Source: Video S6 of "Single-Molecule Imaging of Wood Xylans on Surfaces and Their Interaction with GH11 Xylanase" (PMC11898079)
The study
The authors use high-speed atomic force microscopy (HS-AFM) in liquid to image xylan from birchwood and beechwood adsorbed on bare mica or on APTES-treated mica (AP-mica), and examine how a GH11 endoxylanase from Neocallimastix patriciarum acts on it. No cells are present.

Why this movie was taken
It shows birchwood xylan (BIX) assemblies on AP-mica with the xylanase. In these experiments enzyme is added during imaging (final about 11.8 nM) in 100 mM sodium phosphate buffer, pH 6; the exact moment of addition in this movie is not given. Single panel, tapping mode, no fluorescent marker: colour reports height, from black (0 nm) to white (roughly 13-14 nm). Axes are in nm; the field is about 150 × 150 nm. The printed clock runs from 0 to 177.8 s, about 0.4 s per distinct frame. The moving tip can cause streaks or distortions.

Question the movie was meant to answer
What, if anything, can be seen of the xylanase and of the xylan assemblies over time when the two are together?

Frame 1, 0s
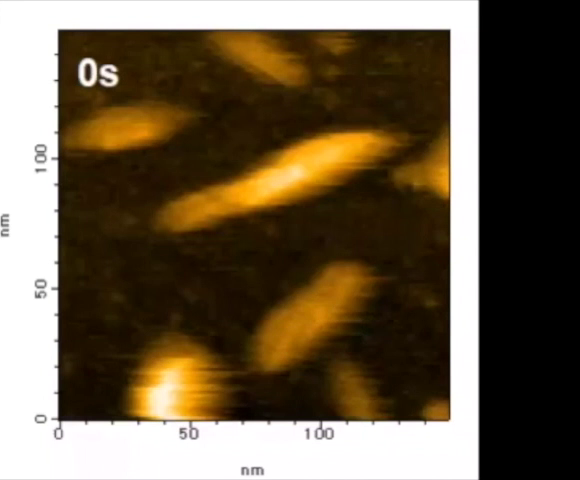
The system is a plant polysaccharide and the enzyme that cuts it, with no cells. Birchwood xylan is a chain of β-1,4-linked xylose carrying occasional methylglucuronic acid groups. Their negative charge should help hold the polymer on the amine-coated mica, while less substituted stretches can associate with one another. GH11 xylanases are small, compact proteins that hold a stretch of chain in a cleft and hydrolyse internal bonds, preferring unsubstituted regions. The experiment asks whether the enzyme can be seen visiting these assemblies, and whether they thin, break or shrink where it can reach the chains.

At the start the xylan sits as separate, elongated assemblies, from short spindles to a central rod nearly 100 nm long. They stand several nanometres tall, far thicker than a single chain, so each is probably a bundle of many chains, with tip broadening exaggerating its width. The central rod is highest near its middle, suggesting uneven packing, and a still taller assembly is cut off by the lower edge, its streaks hinting at loose material or poor tip tracking. Many chains are therefore probably buried, leaving mainly surface chains open to attack. No particle can be identified as xylanase, and this frame cannot show whether enzyme is present yet.

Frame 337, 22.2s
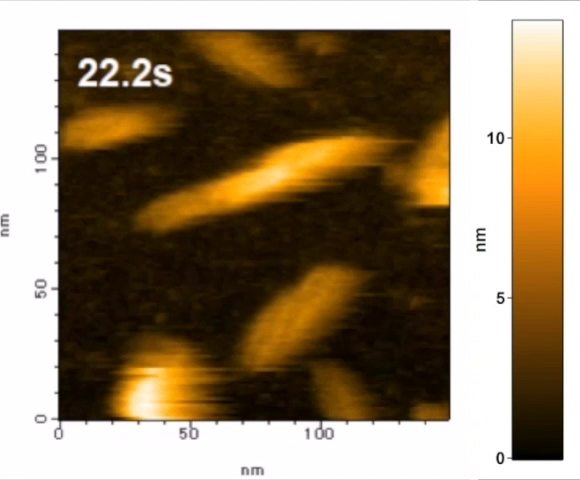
The xylan bundles hold together over these 22 s, with no clear break or sustained thinning. The central rod keeps its length, its slight bend and its high middle, and the broad assembly below it keeps its outline. Faint lengthwise ridges recur on that lower assembly, supporting the idea of chains or thinner bundles packed side by side, though the tip could exaggerate them.

The assemblies all move together by roughly 6–8 nm, mostly after 15 s, so this is stage drift rather than xylan sliding over the amine surface. It also brings more of the assembly at the right edge into view, so its apparent enlargement is not evidence of growth.

Lack of erosion could mean that enzyme is absent or rarely binding, or that packing and side groups shield the chains. Cuts in a few surface chains could also go unseen while neighbouring chains hold the bundle together. Small, low features show briefly on the bare surface, but none persists long enough to be called xylanase.

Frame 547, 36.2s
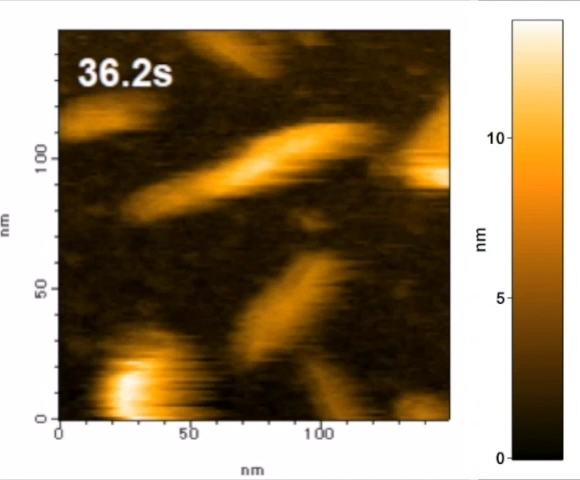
A small particle has settled on the amine surface in the gap between the central xylan rod and the broad assembly below it, the first such feature in this movie to last. It is absent at 24.6 s, shows as a streak at 25 s, is compact within a scan or two and is still present at 36.2 s. It stands about 2–3 nm above the surface and looks roughly 9 nm wide. That suits a GH11 xylanase of a few nanometres broadened by the tip, and resembles the particles in the authors' enzyme-only recording on bare mica (Video S3). However, compact particles of about 2 nm also appear in their recording of xylan on bare mica (Video S2), so size alone cannot separate enzyme from a short xylan fragment.

Its outline changes and it shifts a few nanometres relative to the neighbouring bundles, probably because it is loosely held and nudged by the tip. It touches neither bundle, so this is not visible binding to xylan, let alone cutting.

The bundles keep their lengths and profiles, with no gap or lasting thinning. The extra material at the right edge is again explained by shared drift.

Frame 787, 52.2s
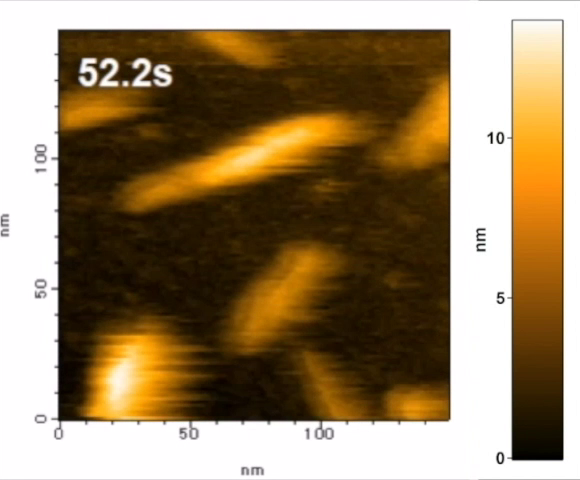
Small particles come close to the central xylan rod, and two may touch it briefly, but none stays. A new particle lands at 41 s between the rod and the spindle beyond its upper flank. At 41.7 and 42.7 s its trailing edge is smeared against that flank, then by about 44 s it becomes a faint, stationary particle a few nanometres away. The candidate below the rod keeps its place until about 46 s and then becomes mobile. It is smeared against the rod's lower flank at 47.7 s, is separate again within a second, and by 52.2 s is a faint, broken patch about 12 nm further along the rod. This could be xylanase visiting the bundle weakly, but particles swept by the tip would look the same, and neither contact leaves a visible cut. A fainter particle beside the lower assembly keeps its place, so surface binding strength probably differs.

The right-edge assembly loses its tall lower part in one or two scans, between 45.2 and 45.6 s: its lower end drops from about 10 to 6 nm and stays low. Drift was bringing this assembly into view, so it cannot explain the loss. Loosely attached material may have been dislodged, and the flat, scan-aligned edge it had before points to the tip. No particle is seen there beforehand to implicate xylanase.

The central rod and lower assembly remain continuous, without marked thinning.

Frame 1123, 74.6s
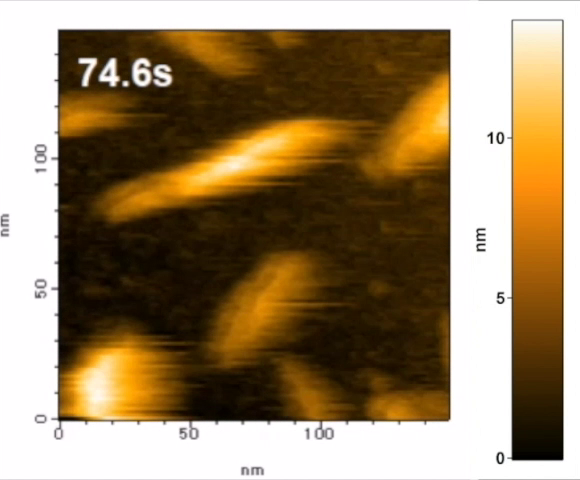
The xylan bundles keep their integrity for another 22 s, while the enzyme candidate in the gap below the central rod does not stay. It is smeared along the scan direction at 56 s and no longer detectable from about 56.7 s. It probably desorbed or was swept away by the tip, as expected for something weakly held on the amine surface. It was not seen docking on the rod before it went. The fainter particle beside the lower assembly remains, moving only with the shared drift of about 8 nm, which fits firmer adhesion.

The central rod keeps its length, width and high middle, so any cutting has not released enough chains to thin it measurably. The lower assembly keeps its lengthwise ridge; its footprint reads slightly smaller, which is too small a change to assign a cause. Drift brings a taller part of the right-edge assembly into view, so this is not evidence of regrowth. A low patch beside the lower-right assembly from about 63.6 s could be newly adsorbed enzyme or loose xylan, but its identity is unresolved.

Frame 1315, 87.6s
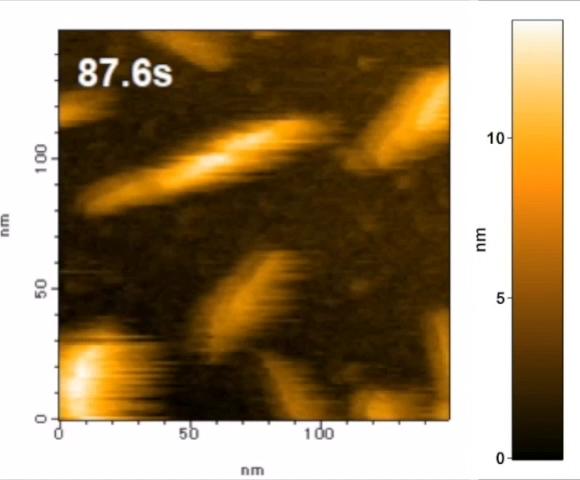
The xylan bundles again stay intact, and no particle is seen docking on them, so any hydrolysis remains below what this imaging can resolve. The central rod keeps its length and high middle. Its crest sometimes looks split into two overlapping ridges, which could reflect strands packed side by side, but the split comes and goes between scans and is not evidence of a cut.

The shared drift of roughly 6–9 nm continues. It carries a narrow xylan assembly into view at the lower right edge and exposes a lengthwise ridge on the larger one above, so neither has newly formed or grown. The faint particle beside the lower assembly and the low patch near the lower-right one both travel with the bundles. Both therefore seem firmly held on the amine surface, unlike the candidate that disappeared. Staying in place does not distinguish adsorbed enzyme from a xylan fragment, and it would be non-productive binding if either is xylanase.

The tall lower-left assembly gains an abrupt, scan-aligned step that varies from scan to scan, more likely poor tip tracking or loose material than erosion.

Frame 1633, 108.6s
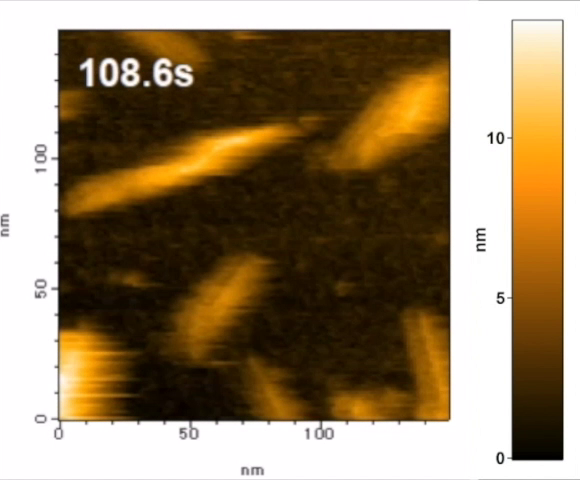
The central xylan rod is becoming slimmer, the first gradual loss from a bundle in this movie. Its thicker half narrows from about 14–15 nm to 11–12 nm at half height between 87.6 and 108.6 s, and its cross-section falls by roughly a fifth while its crest drops less than 1 nm. The retreat is on the upper flank, the side away from the lower assembly, and the upper tip also draws back slightly. The right-edge assembly does not narrow alongside it, so a sharper tip is a poor explanation. Gradual loss of outer strands fits surface erosion by xylanase, which would attack exposed chains first, but strands loosened by the tip could leave in the same way. No enzyme is seen on that flank.

A low dot becomes distinct just where the rod's upper tip used to end. It could be a strand left behind, a particle uncovered by the retreat or a newly adsorbed one. A second weakly held particle, another possible xylanase, appears on the bare amine surface beside the lower assembly from about 100 s and shifts by about 10 nm. It contacts no bundle.

The lower assembly stays whole, though its footprint is also somewhat smaller than at the start. Continuing drift exposes more of the narrow right-edge assembly, where paired lengthwise ridges again suggest strands packed side by side.

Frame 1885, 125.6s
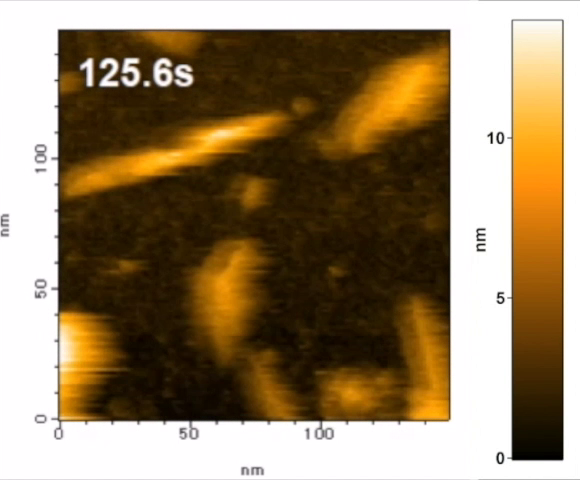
The lower xylan bundle changes shape and orientation, the clearest rearrangement of an assembly so far. It is in its old pose at 109.6 s, starts to turn at 110.4 s and is almost fully turned by about 113.6 s, its lower end swinging roughly 15–20 nm toward the neighbouring spindle while its upper end stays near its place. The new pose persists. Its ridge now bends near the upper end, and it stands about 1–2 nm taller. The other bundles keep their orientation, so shared drift cannot explain this. Probably its lower part was weakly anchored to the amine surface and the tip pushed it over, letting it pivot, bend or partly roll. Enzymatic loosening is possible, but no particle is seen docking beforehand and no clear loss of material follows.

The central rod goes on losing its upper flank while staying continuous. By 125.6 s its thicker half is about 10 nm wide, against 15 nm for the first 80 s, with its crest little lower. This steady retreat, unlike the sudden swing, suggests strands leaving a few at a time, by hydrolysis or by peeling.

A compact particle about 4 nm high appears below the rod at about 125 s, absent at 124.6 s. It could be xylanase or a xylan fragment, and touches neither bundle. The recent particle beside the lower bundle now mostly follows the drift, so it looks more firmly held. The dot beyond the rod's tip stays in place.

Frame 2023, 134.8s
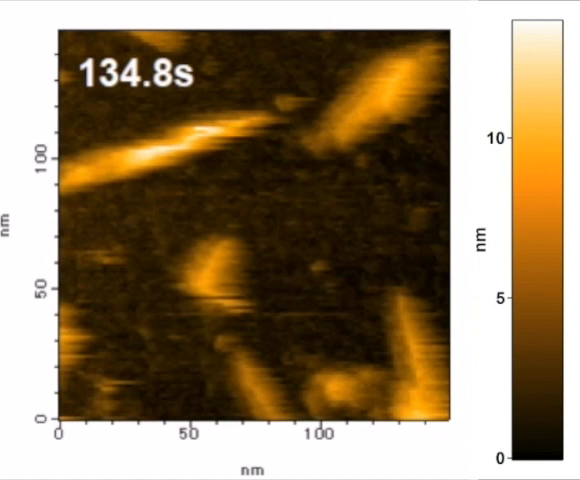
The lower xylan bundle abruptly loses its lower half, the largest sudden loss from any bundle so far. It is essentially whole at 133.8 s, its footprint drops by about a third within a second, and at 134.8 s it ends in a ragged, scan-aligned edge over bare surface, with only a small piece left near the neighbouring spindle's tip. The streaks, a brief line-like interruption of the same region at 131.6 s and the bundle's earlier swing favour weakly anchored xylan pulled away or displaced by the tip. Because the image is built line by line, the bundle could have moved mid-scan rather than been severed. A small particle appears on the bare surface roughly 15–20 nm from this part of the bundle between about 128.7 and 132 s, but it is not seen docking there, and prior weakening by hydrolysis remains a guess.

The tall lower-left assembly also loses height and its lower part from 131.6 s, more than drift explains, probably as loose material detaches. From about 132 s the rod, the lower bundle and the spindle all read about 1 nm taller together, so tip or feedback conditions probably changed as that material left. The particle below the rod reads taller and two-lobed at 130–130.7 s, perhaps because a second particle joined it, and is gone by about 131 s without visibly docking. The rod stays continuous, and its narrowing levels off at a width of about 9–10 nm.

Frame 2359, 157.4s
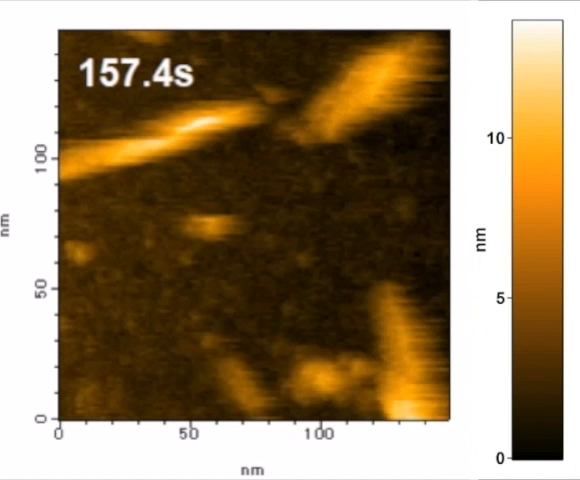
The lower xylan bundle almost disappears within about 15 s, confirming that the earlier loss was real material leaving its place and not just movement within one scan. Its stump shrinks slowly until about 143 s, is hollowed into a crescent by 144–148 s, then collapses between 148 and 149 s to a small, streaked patch near its former upper end, 6–7 nm closer to the central rod. Such stepwise loss and shifting suit weakly anchored strands being peeled away by the tip. Cuts by xylanase could have loosened them, but no docking particle is seen.

The neighbouring spindle becomes lower again, but only back to the height it had before the brief rise of all bundles near 132 s, so this is not evidence of erosion. The central rod stays continuous and no longer narrows, its two offset ridges distinct, supporting overlapping strands. Its earlier flank loss has therefore stopped rather than run on to a break, perhaps because what remains is more tightly packed or better anchored. The low particle nearby becomes compact but is still unidentified. The lower-left assembly's disappearance is partly explained by leftward drift.

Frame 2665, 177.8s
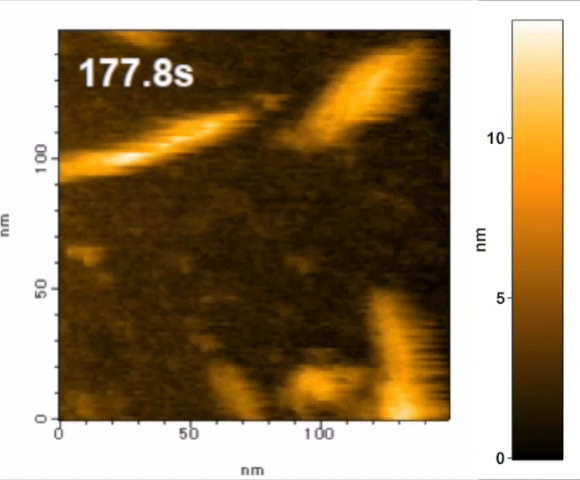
The last visible piece of the lower xylan bundle dwindles and then drops out of view. At 157.4 s it is a compact patch below the central rod. It then breaks into scan-aligned streaks and loses more than half its footprint, coming and going as a thin trace around 174 s, still about 4–5 nm high at 176.8 s and missing only in the last scans, by 177.4–177.8 s. It jitters by a few nanometres from scan to scan but keeps the same average distance from the rod. A piece that moves between scan lines looks loosely held, so desorption or sweeping by the tip is the likeliest end, though half a second of absence cannot show that it has gone for good. Xylanase could have trimmed it into something small enough to detach, but no enzyme is seen on it.

The neighbouring spindle keeps its height. The rod stays continuous in view and holds its slimmer width of about 10 nm; its highest point switches between its two ridges from scan to scan. The dot beyond its tip and the small remnant near the spindle also stay in place. In this last interval, loss is thus confined to loosely held xylan, and no visible docking or cutting by xylanase can be confirmed.

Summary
Birchwood xylan chains lie on amine-coated mica as bundles several nanometres tall, probably held by their negatively charged side groups and by association between chains. GH11 xylanases need a stretch of three unsubstituted xyloses to cut (PMC6208967), so only suitable chains at the bundle surface should be open to attack. For about 85 s most bundles keep their form while drifting together, although the right-edge assembly loses its tall part at 45.2–45.6 s. The central rod then loses its upper flank gradually: its thicker half narrows from about 15 nm to 9–10 nm between 85 and 130 s, with its crest height nearly kept, and then holds steady without breaking. The lower bundle swings at 110.4–113.6 s, loses its lower half at about 134 s, collapses to a small patch at 148–149 s and is missing in the last scans (177.4–177.8 s). The tall lower-left assembly also loses material from about 131.6 s. Small particles come and go on the surface: one lasts from 25 s to about 56 s, another from 125 s to about 131 s. Loss is therefore of two kinds: slow retreat of one flank of the rod, and sudden removal of weakly anchored xylan.

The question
The movie answers this partly. Xylan behaviour is clear: the rod thins slowly from one side (85–130 s), the lower bundle is displaced and removed (110–113.6 s, 134–149 s), and other bundles persist. Xylanase is not clearly identified. Particles about 2–4 nm high are plausible candidates (25–56 s, 41–44 s, 125–131 s), but similar particles also appear in the authors' recording of xylan on bare mica. Two may touch the rod for a scan or two (41.7–42.7 and 47.7 s), without staying or leaving a cut. The rod's gradual thinning is the best candidate for enzymatic erosion, but neither it nor the lower bundle's loss can be assigned to hydrolysis: the time of enzyme addition is unknown, this movie contains no enzyme-free control, and high-speed AFM tips can disrupt even strong molecular binding (PMC7496922). Streaked, scan-aligned edges point to the tip for the lower bundle.

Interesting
1. The rod loses about 40% of the cross-section of its thicker half over some 45 s, almost all from one flank, while the other flank and the crest hardly move. The right-edge assembly does not show the same lasting narrowing, so a tip change is unlikely. Strands may leave from the outside until a tighter core remains. The narrowing is clear; the cause is uncertain. Repeating this with no enzyme or inactive enzyme, at several tapping forces, would separate hydrolysis from tip peeling.

2. The lower bundle pivots about 20 s before it starts losing its lower end, and is then lost from that end upward. Anchoring may fail before the strands separate, with or without prior cutting. Lengthwise, offset ridges on it and on the rod suggest strands packed side by side or twisted, though a double tip can mimic them. Changing the tip and rotating the scan would test this.

3. Some small particles wander and vanish, while others stay for tens of seconds. The dot beyond the rod's tip sits where that tip ended earlier, so it may be a strand left behind. Amine sites may hold enzyme or fragments with different strengths, perhaps diverting enzyme from xylan. Confidence is low. Enzyme-only and xylan-only amine surfaces, or labelled xylanase with correlated fluorescence, would identify them.

